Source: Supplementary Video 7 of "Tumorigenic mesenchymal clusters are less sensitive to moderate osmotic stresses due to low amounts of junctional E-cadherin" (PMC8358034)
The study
The authors culture small clusters of epithelial and tumour cell lines on fibronectin-coated glass, add PEG 300 to raise the osmotic pressure moderately, and measure migration, cell volume and stiffness. They also test what cell–cell adhesion contributes.

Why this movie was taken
It belongs to the experiments with EGTA, used at 5 mM to disrupt cell–cell junctions. The cells are MCF-10A, a non-tumorigenic human breast epithelial line, treated with EGTA and no PEG; a companion movie adds 2.5% PEG. Nuclei are labelled live with SiR-DNA, shown in white on black; cell bodies and junctions are not labelled. The coloured squares and dotted lines appear to be the overlay of the tracking software (CellTracker, Matlab), marking tracked nuclei and their trajectories. Single panel, Leica SP5 microscope, x20 lens. Total duration 8 h in 96 frames, so about 5 min per frame (inferred). No clock or scale bar is visible.

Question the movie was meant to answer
How do MCF-10A cells move, and how fast, when their cell–cell junctions are targeted with EGTA?

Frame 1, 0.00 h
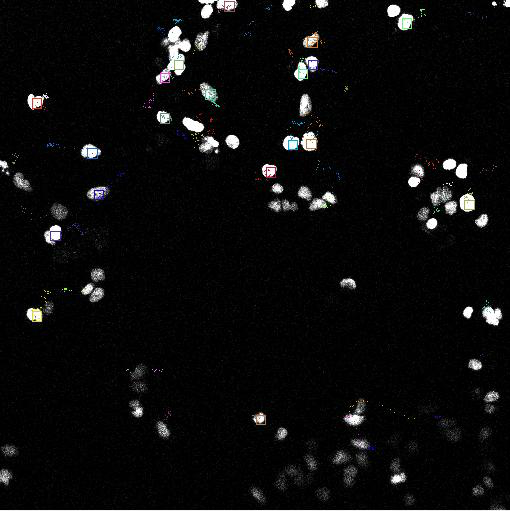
These are MCF-10A breast epithelial cells crawling on fibronectin, seen only through SiR-DNA bound to their chromatin, so each nucleus stands in for an unseen cell body. Normally E-cadherin links neighbours: calcium stiffens its extracellular domains so they can bind across the gap, while catenins tie them to actin. Those junctions let cells pull on one another, hold a cluster together and coordinate its movement, while integrins grip the fibronectin. EGTA at 5 mM should strip calcium from the cadherins but largely spare magnesium, which can still support integrin adhesion. The experiment asks how the cells move when this coupling is weakened, without the added osmotic pressure of PEG.

At the start the cells are still mostly in small, irregular groups, with some nuclei touching and others a nuclear width or more apart, alongside a few isolated cells. Clustering does not prove that junctions are intact, since cells that have just lost cadherin adhesion would still sit side by side. Most nuclei are smooth ovals, as expected of interphase cells. Their uneven brightness could reflect dye uptake, DNA content, compaction or focal height, so it does not by itself identify dividing or dying cells. The dotted tracks already extend away from nuclei, so they cannot yet be read as past movement.

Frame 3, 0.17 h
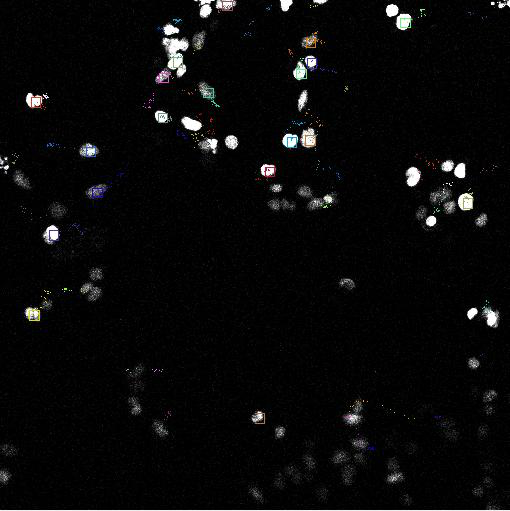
Over these first ten minutes the cells mostly jostle beside their neighbours, and no cluster breaks up. Nearly all nuclei shift together by the same small step, which is stage drift rather than collective migration.

Against that background, a lone cell near the compact group at the right edge closes about half a nuclear width toward it, mostly in the first five minutes. In the cluster at the right, two nuclei that were separate at the start come to overlap, probably because one cell slides against or partly over the other; this is not evidence of fusion. In the crowded upper-left group, one nucleus pulls slightly clear while the others rearrange. Such local movements, in differing directions, would need actin-driven traction through integrins, which EGTA should largely spare, but they do not show whether cadherin bonds have let go.

Many nuclei fade together while rounder ones stay saturated, so focus drift is likelier than a chromatin change; the brighter cells may simply sit higher.

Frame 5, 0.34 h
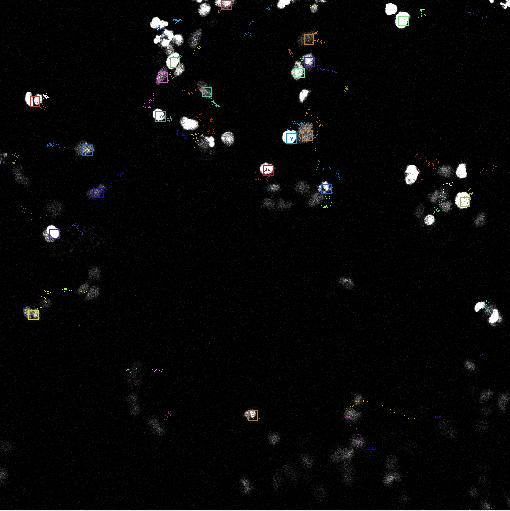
Individual cells are now changing places with their neighbours, as expected if cells can move without towing the whole group. At the end of the small central row, one nucleus slides past its neighbour by more than half a nuclear width, mostly in the first five minutes, while that neighbour barely moves. Low in the field, two separate cells draw farther apart. This fits weakened cadherin coupling but does not prove it, since MCF-10A cells can also rearrange with junctions intact.

In the crowded upper-left group, the outermost nucleus moves about one nuclear width outward, and the packed mass behind it resolves into several small, saturated bodies. These could be overlapping cells spreading apart, or chromatin condensing and fragmenting in a dying cell; only later frames can tell. In the central column, an elongated nucleus shrinks to about half its starting area while staying saturated, so its chromatin is probably condensing rather than leaving focus.

Two bright nuclei, one in the central pair and one in the right-hand cluster, dim strongly while close neighbours stay saturated. Those cells may be flattening out of focus, although general focus drift continues and saturation could hide dimming in the neighbours.

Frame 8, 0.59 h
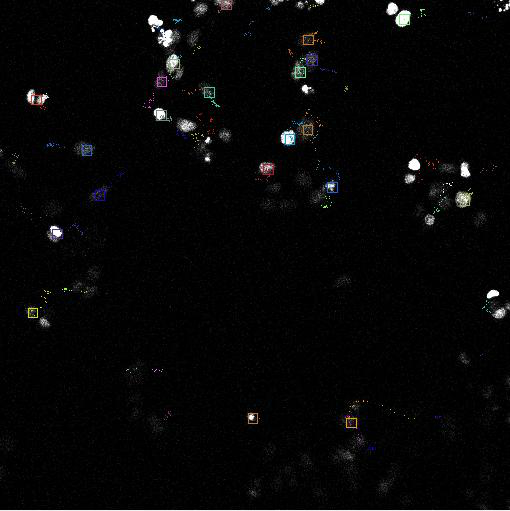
A cell in the central column is probably dying: its elongated nucleus has shrunk to less than a third of its starting area, stays saturated and is budding off a small piece. Condensation and fragmentation would do this, whereas defocus would spread and dim the signal.

Some living cells move relative to their closest neighbours, and no group disperses. In the right-hand cluster, the two nuclei that had come to overlap separate again into two round bodies within about ten minutes. They were already two cells at the start, so this is slippage, not division. At the right edge, the once-lone cell has joined the group; its nucleus becomes a crescent curved against its neighbours while another bright nucleus lies opposite. The crescent probably shows the nucleus being squeezed or wrapped around a flatter cell between them; the two are not recent daughters. Such contact-making and slippage are what weakened cadherin coupling would allow, though they do not demonstrate it.

The packed upper-left bodies have not resolved into ovals but regroup into a lumpy mass, making chromatin fragmentation more plausible there too. A lone low-central nucleus shrinks to a small, intense spot, possibly condensing, although widespread dimming still points to focus drift.

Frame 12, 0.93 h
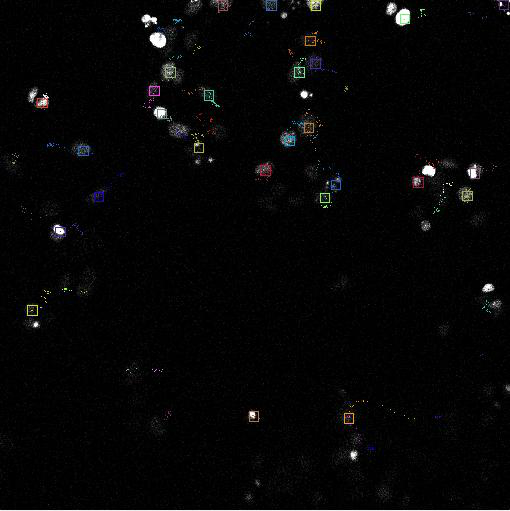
An isolated cell is now migrating persistently: the faint lone nucleus below the right-edge pair covers more than two nuclear widths in twenty minutes, in small steps in one direction. Without attached neighbours it needs only its own integrin traction and polarity, so it says little about junctions. In the right-hand cluster, the two bodies that separated earlier advance inward together; the brighter one swings around its partner but stays about as far from it. They may still adhere, or simply crawl the same way.

Other cells appear to be dying. Compact bright spots replace broader faint nuclei near the left edge and low in the field, while one nucleus in the ring-like cluster breaks into dim specks. Defocus should blur rather than concentrate signal, so chromatin condensation and fragmentation are now likelier, though EGTA is not shown to be the cause.

One correction: the larger upper-left mass has rounded into a smooth body, so it did not keep fragmenting; only the smaller clump beside it remains beaded.

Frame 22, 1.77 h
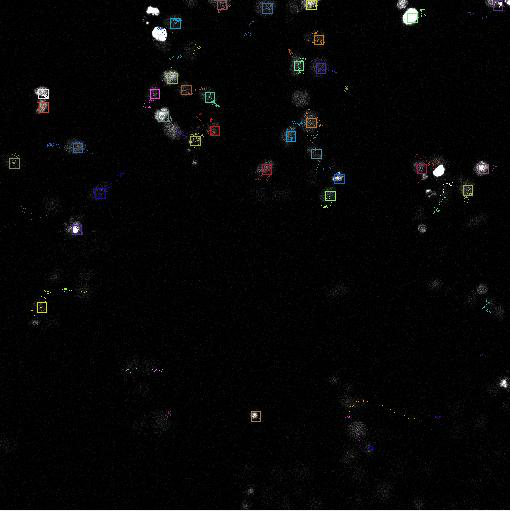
Chromatin is expanding in one cell and breaking up in another. In the central column, the small, intense nucleus with a satellite speck stays compact until about 1.25 h, roughly doubles in width within ten minutes, then fades while its close neighbours change less. Having first condensed and shed a piece, it is probably a dying cell losing membrane integrity, so that condensed chromatin swells and disperses. I see no sister nucleus to suggest mitosis. In the right-hand cluster, small fragments appear beside the brightest nucleus by 1.35 h and persist, favouring chromatin fragmentation.

The compact left-edge and lower-field spots I took as dying have dimmed, so death is less certain there; the low-central one stays condensed.

A single cell is meanwhile the fastest traveller: the lone migrating cell inside the right edge covers another three nuclear widths by 1.5 h, then almost stops short of the right-hand cluster. Over its whole run since 0.6 h it averages nearly six widths per hour, which free traction on fibronectin can explain. One left-side nucleus advances about one nuclear width while nearby cells barely shift, and the left-edge pair pivots without separating. Groups loosen locally but do not scatter, so any cadherin loss has not dispersed them.

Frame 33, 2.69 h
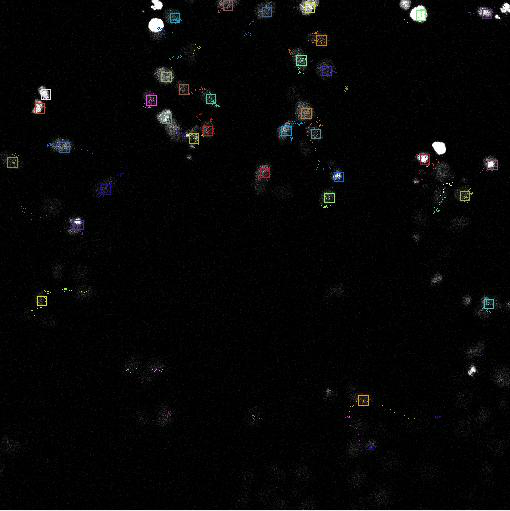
Cells are moving independently of one neighbour while keeping or gaining another, so contacts turn over without scattering the groups. In the central column, one nucleus travels more than a nuclear width in under an hour, mostly before 2.2 h. It joins the pair above while the cells below hardly move, as weak or easily renewed adhesion would allow.

In the right-hand cluster, the saturated nucleus moves well over a nuclear width, and a faint nucleus appears in its wake. One cell has probably passed over or beside a flatter one. Its tracked partner brightens by 1.94 h and moves the same way. The small fragments nearby fade, while the large nucleus stays whole, so they need not be its debris.

At the right edge, a small bright nucleus moves about two nuclear widths inward, mostly after 2.2 h, while the cell that had migrated so fast earlier stays almost still.

The low-central nucleus I took as condensed swells about threefold in area within five minutes at 2.1 h, at first without losing total SiR-DNA signal, then loses roughly two thirds of it by 2.7 h. The chromatin therefore expands before it thins out, as in the central column. Rupture of a dying cell explains this better than a rounded cell re-spreading.

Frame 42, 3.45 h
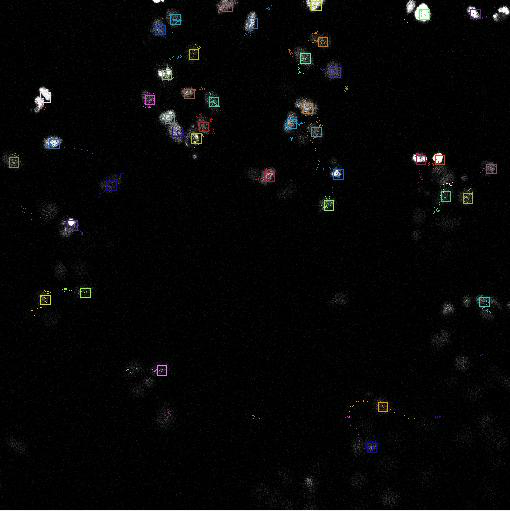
Several cells keep migrating alone while the groups persist. At the right edge, one faint nucleus advances nearly three nuclear widths inward at a fairly steady pace. The small cell that had earlier run inward and stalled now turns back, covering about two and a half widths toward the edge group, mostly before 3.05 h, then slows. Traction on fibronectin could drive both; the slowing may mean contact with unseen neighbours, but not necessarily renewed cadherin adhesion.

Below them, a cell has probably lysed: its compact bright nucleus more than doubles in area by about 2.9 h, then becomes broad and faint by 3.3 h, still drifting slowly inward. By 3.45 h it has lost most of its signal while its close neighbours keep theirs, so focus drift is not the cause, and a re-spreading cell should keep its chromatin.

Near the upper left, the saturated round body vanishes between 3.29 and 3.37 h, exposing the dimmer, textured nucleus that had shown as a rim beneath it. This was probably a dead cell lying on a spread one and finally washing off.

In the right-hand cluster, the bright pair turns side by side but keeps its spacing, so the two may remain coupled.

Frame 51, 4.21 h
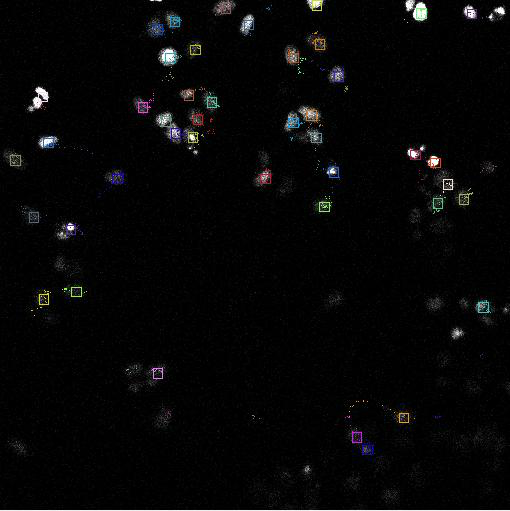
Two migrating cells meet head-on at the right edge and pass each other without stopping. The faint one heading inward and the small bright one heading back toward the edge come almost into contact at 3.9 to 4.0 h, slide by, and each covers more than two nuclear widths over the interval. Cells that bound firmly on contact would be expected to pause or turn, so this is among the clearer signs of weak or brief adhesion, though intact junctions cannot be excluded from nuclei alone. The bright cell's earlier slowing beside the edge group was therefore not lasting capture.

Elsewhere, cells pivot around neighbours while the groups stay assembled. Below the upper groups, a faint nucleus swings about a quarter turn around its brighter partner, which barely moves, and ends slightly farther away by 3.9 h. Low in the field, a faint nucleus travels more than a nuclear width at a steady pace, consistent with integrin traction alone.

At the top of the ring-like cluster, one nucleus shifts nearly its own width outward between 3.7 and 3.9 h, becoming rounder and brighter. The cell has probably rounded up, perhaps before mitosis or as its adhesion loosened, but no metaphase plate or division is visible.

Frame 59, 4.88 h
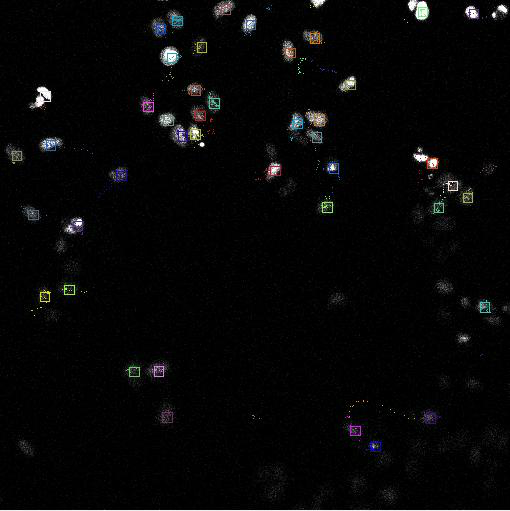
Cells keep gaining and losing neighbours, and some separations are now clear. Below the upper central pair, one cell moves about a nuclear width away, mostly before 4.55 h, then nearly stops, while the pair edges the other way. Low in the field, one lone cell continues steadily for more than a nuclear width, and two close cells draw apart. Integrin traction in opposing directions could do this once cadherin bonds are weak, though intact junctions can also remodel.

Elsewhere, a brightening central nucleus and the faint one above it advance together while a third lags, so some cells may still be coupled or simply share a direction. The bright right-hand pair closes to near contact, mostly after 4.63 h; their earlier constant spacing was therefore no sign of a fixed link.

A dying cell near the bottom probably ruptures: its compact bright nucleus is replaced within five minutes, at 4.29 h, by a round disc about three times larger in area and more than a nuclear width away, which keeps shifting and thins to a faint smear by about 4.6 h. The swelling points to chromatin dispersing, and the displacement suggests a cell no longer gripping the fibronectin.

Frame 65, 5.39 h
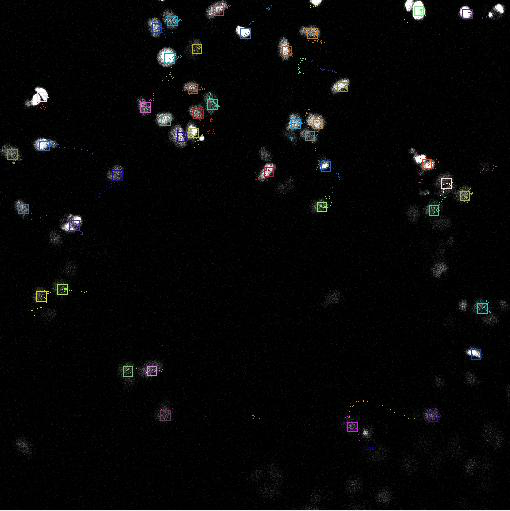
Isolated cells keep migrating on their own, and two of them brighten as they move. Just below the right-edge group, the same small cell that has already run inward and turned back travels another one and a half nuclear widths outward, mostly after 5.05 h, as its nucleus brightens. At the top of the field, another moves more than half a nuclear width, mostly before 5.14 h, while its oval, textured nucleus rounds up and saturates, losing only about a fifth of its area. Such cells may be rounding up and lifting their chromatin into the focal plane. Condensation before mitosis or death is also possible, but neither division nor fragmentation is visible. The right-hand cell's long history of directed travel fits active traction better than passive slipping of a corpse, so brightness alone should not be read as death.

Nearby, the faint cell it passed earlier advances steadily by just over one nuclear width toward the right-hand cluster. There, the bright pair stays in near contact. The upper groups change little, so any weakening of cadherin adhesion still has not scattered them.

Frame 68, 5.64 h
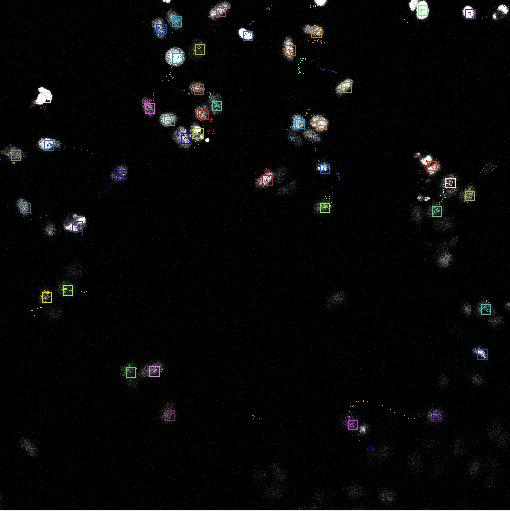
Cells can trade neighbours within minutes while staying in loose contact. In the three-cell group near the middle of the field, the faint cell above the bright one travels about one and a half nuclear widths, most of it between 5.47 and 5.56 h, and ends between the bright nucleus and the dim third one. The bright cell edges away while the third barely moves. Integrin traction with weak or quickly broken cadherin contacts would allow this, though cells with intact junctions can also rearrange. The two that I suggested at 4.88 h might be coupled are therefore not held in a fixed arrangement.

On the left, the faint companion of a bright nucleus moves slightly away and becomes more compact. The faint cell below the right-hand cluster continues toward it by over half a nuclear width.

Within that cluster, two small bodies brighten by 5.64 h. They may be condensed chromatin fragments, or debris returning to focus. The other groups hold together.

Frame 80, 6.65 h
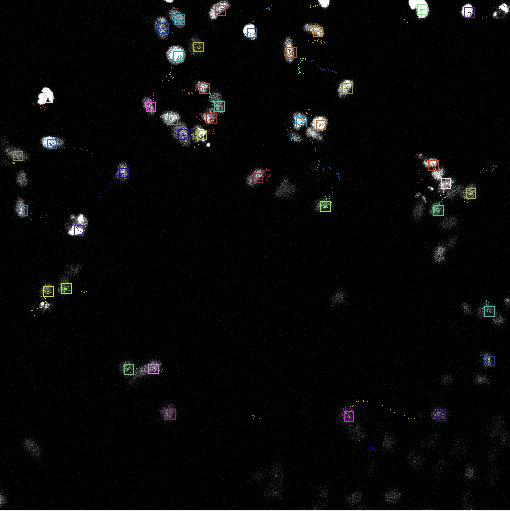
A cell in the central column has probably died by lysis, its chromatin swelling and dispersing. Its nucleus stays small and intense until just after 6.0 h, is round and about two and a half times larger in area at 6.15 h, nearly five times larger and dimmer by 6.32 h, and almost undetectable soon after 6.5 h, while the nucleus just below it keeps its brightness. Loss of nuclear and plasma membrane integrity would let compacted chromatin expand and its SiR-DNA signal thin out. A rounded cell re-spreading should leave a flat nucleus behind, and focus drift should dim its neighbour too. It does not show that EGTA is the cause.

A second cell, low on the left beside a tracked pair, is probably dying by apoptosis: a compact bright body appears there by 6.06 h and becomes two- or three-lobed by about 6.4 h, as condensing and fragmenting chromatin would.

Nearer the middle, the bright cell of the three-cell group moves about half a nuclear width away, while its two faint companions come to overlap, so neighbours keep shifting. The ring-like and upper groups barely rearrange, and those cells still stay together.

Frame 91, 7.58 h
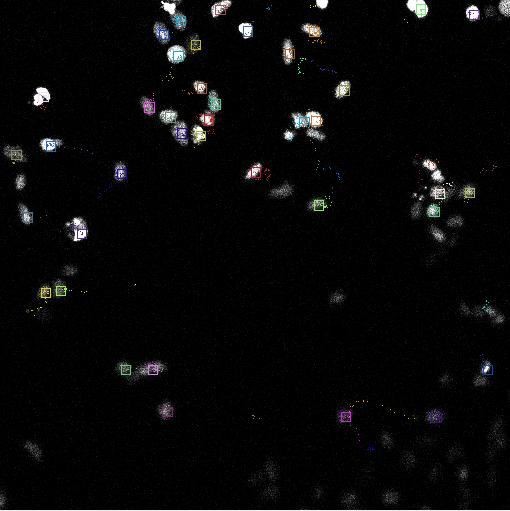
Neighbours are drawing together in one group while an outside cell approaches another, so contacts can still form under EGTA. In the upper central cluster, the two brightest nuclei close by about half a nuclear width until they touch, while a smaller neighbour brightens and becomes compact, mostly by 7.0 h. The faint cell below the right-hand cluster advances about a nuclear width toward it before 7.0 h, then slows nearby, ending a solitary journey of about nine widths since 2.5 h. Integrin traction could bring cells together this way, but proximity does not show that cadherins have re-engaged.

Low on the left, the lobed bright body beside the tracked pair breaks into several small specks from about 6.8 h and is gone by 7.1 h, leaving only a broad, faint nucleus; the pair stays similarly bright. Breakdown into specks favours apoptosis over a rounded cell flattening, and the faint nucleus may be a spread cell beneath it.

The long-distance migrant at the right edge, which had dimmed, becomes intense again by 7.24 h and stays so while it barely moves: rounding, or condensation before mitosis or death. The groups remain assembled.

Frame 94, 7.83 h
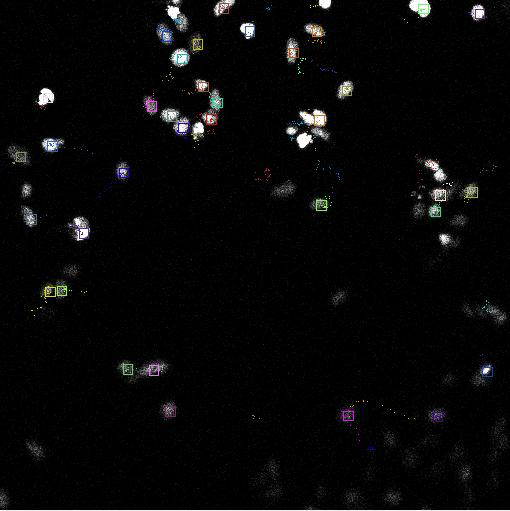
A loosely attached cell has probably let go of the fibronectin and landed against another group. The bright cell of the three-cell group vanishes between 7.58 and 7.66 h, leaving no residual nucleus, while its faint neighbours stay put. In the same five minutes a saturated, lumpy body appears at the lower edge of the upper central cluster, three to four nuclear widths away, and then stays there. Crawling could hardly cover that distance so fast. Detachment and passive drift would fit, with weak cadherin bonds giving little restraint, but the arrival could be a different floating cell and the loss could be rapid lysis. Not every change of neighbours here therefore reflects traction-driven migration.

The lowest nucleus of the right-hand cluster becomes compact and bright by 7.75 h, and one in the ring-like cluster does so by 7.83 h. Those cells may be rounding up or condensing chromatin; neither divides. The other groups stay assembled, so eight hours in EGTA has not scattered them.

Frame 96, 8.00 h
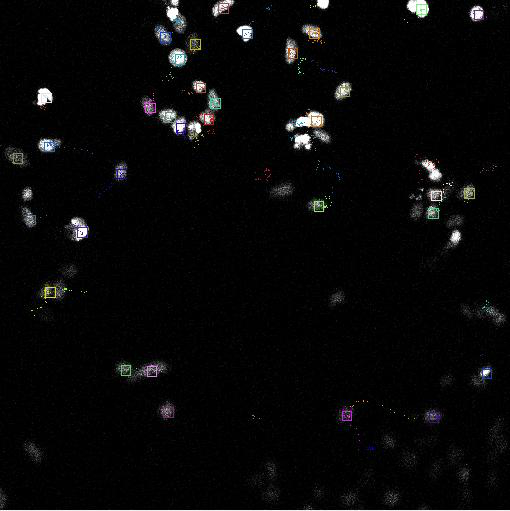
The cell that appeared beside the upper central cluster is probably dying by apoptosis. Its dense chromatin stretches into a lobed body by 7.92 h and by 8.00 h is a cluster of small, saturated lumps, as expected when caspase activity condenses and breaks up a nucleus. Catastrophic mitosis could look similar, but two matched daughter sets do not appear. If it is the cell I suggested had let go, early death rather than weakened cadherin bonds may explain its detachment.

Below the right-hand cluster, the compact bright nucleus shifts about one nuclear width toward the field edge, against the slight common drift, turning as it goes. The cell may be rounded and loosely held; signal shifting between overlapping nuclei is also possible. No division is visible.

The remaining groups hold their arrangement. Over eight hours, cells migrated alone and exchanged neighbours without scattering, so loosened coupling is plausible, but junction loss and its effect on speed need junction labelling and an untreated control.

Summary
MCF-10A cells normally combine integrin traction on fibronectin with pulling through calcium-dependent E-cadherin junctions. EGTA should weaken the junctions while largely sparing traction, and the nuclei behave compatibly with that: individual cells crawl, pivot and change neighbours while their groups stay assembled. Widespread dimming by 0.93 h mostly reflects focus drift; the untreated companion movie dims too. The longest journeys are solitary. One right-edge cell runs over five nuclear widths inward between 0.6 and 1.5 h, stalls, turns back after about 2.7 h and ends near its start. Another travels about nine widths from 2.5 to 7.0 h, and the two pass without stopping near 3.9 h. A faint cell changes sides in its three-cell group between 5.47 and 5.56 h. Several cells die. Compact nuclei swell two- to five-fold in area within minutes and fade, at about 1.3, 2.1, 2.8, 4.3 and 6.1 h, suggesting lysis after condensation. Others break into specks or lumps, suggesting apoptosis, including a body that appears beside the upper central group at 7.66 h as a bright cell elsewhere vanishes. No division is clearly visible.

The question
The movie answers this partly. Motion is individual and very uneven. Automatically tracked nuclei typically shift only about a third of a nuclear width in an hour, but lone cells do far more: nearly six widths per hour in the fastest run, and about two per hour sustained for over four hours. A lower-field cell, probably followed under two tracker marks, averages about one and a half per hour until 5.4 h. In the untreated MCF-10A movie, measured the same way, the typical hourly shift is similar, about 0.4 width, so EGTA did not plainly speed up the average cell. Each condition is one field, and without a scale bar I cannot give micrometres. Groups persist at 8.00 h, so EGTA did not scatter them. Junctions are unlabelled, so their loss is not established.

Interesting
First, migration slows with time. The typical hourly shift falls from about half a nuclear width in the first two hours to about a fifth at the end, and the share of one-hour shifts exceeding one width falls from roughly 16% to 1%. Without EGTA it changes little, whereas with EGTA plus PEG it also falls. EGTA may gradually weaken substrate adhesion or energy supply. I am fairly confident of the slowing in this movie, less of its cause; replicates, calcium restoration and adhesion-site imaging would test it.

Second, I found no clear mitosis among dozens of nuclei in eight hours, although MCF-10A cultures normally cycle in roughly a day. SiR-DNA itself can cause DNA damage responses and reduce mitotic entry in human cells [PMC5962532], and calcium chelation could add to this. Confidence is low to moderate, given saturation and defocus; compare phospho-histone H3 with and without EGTA and the dye.

Third, deaths recur, but the untreated movie also contains nuclei that fragment, and compact nuclei that enlarge and fade, so EGTA need not be responsible; light, dye or handling could be. A floating dying cell would also contaminate speed measurements. Caspase and membrane-integrity dyes, counted with and without EGTA and illumination, would separate these causes.

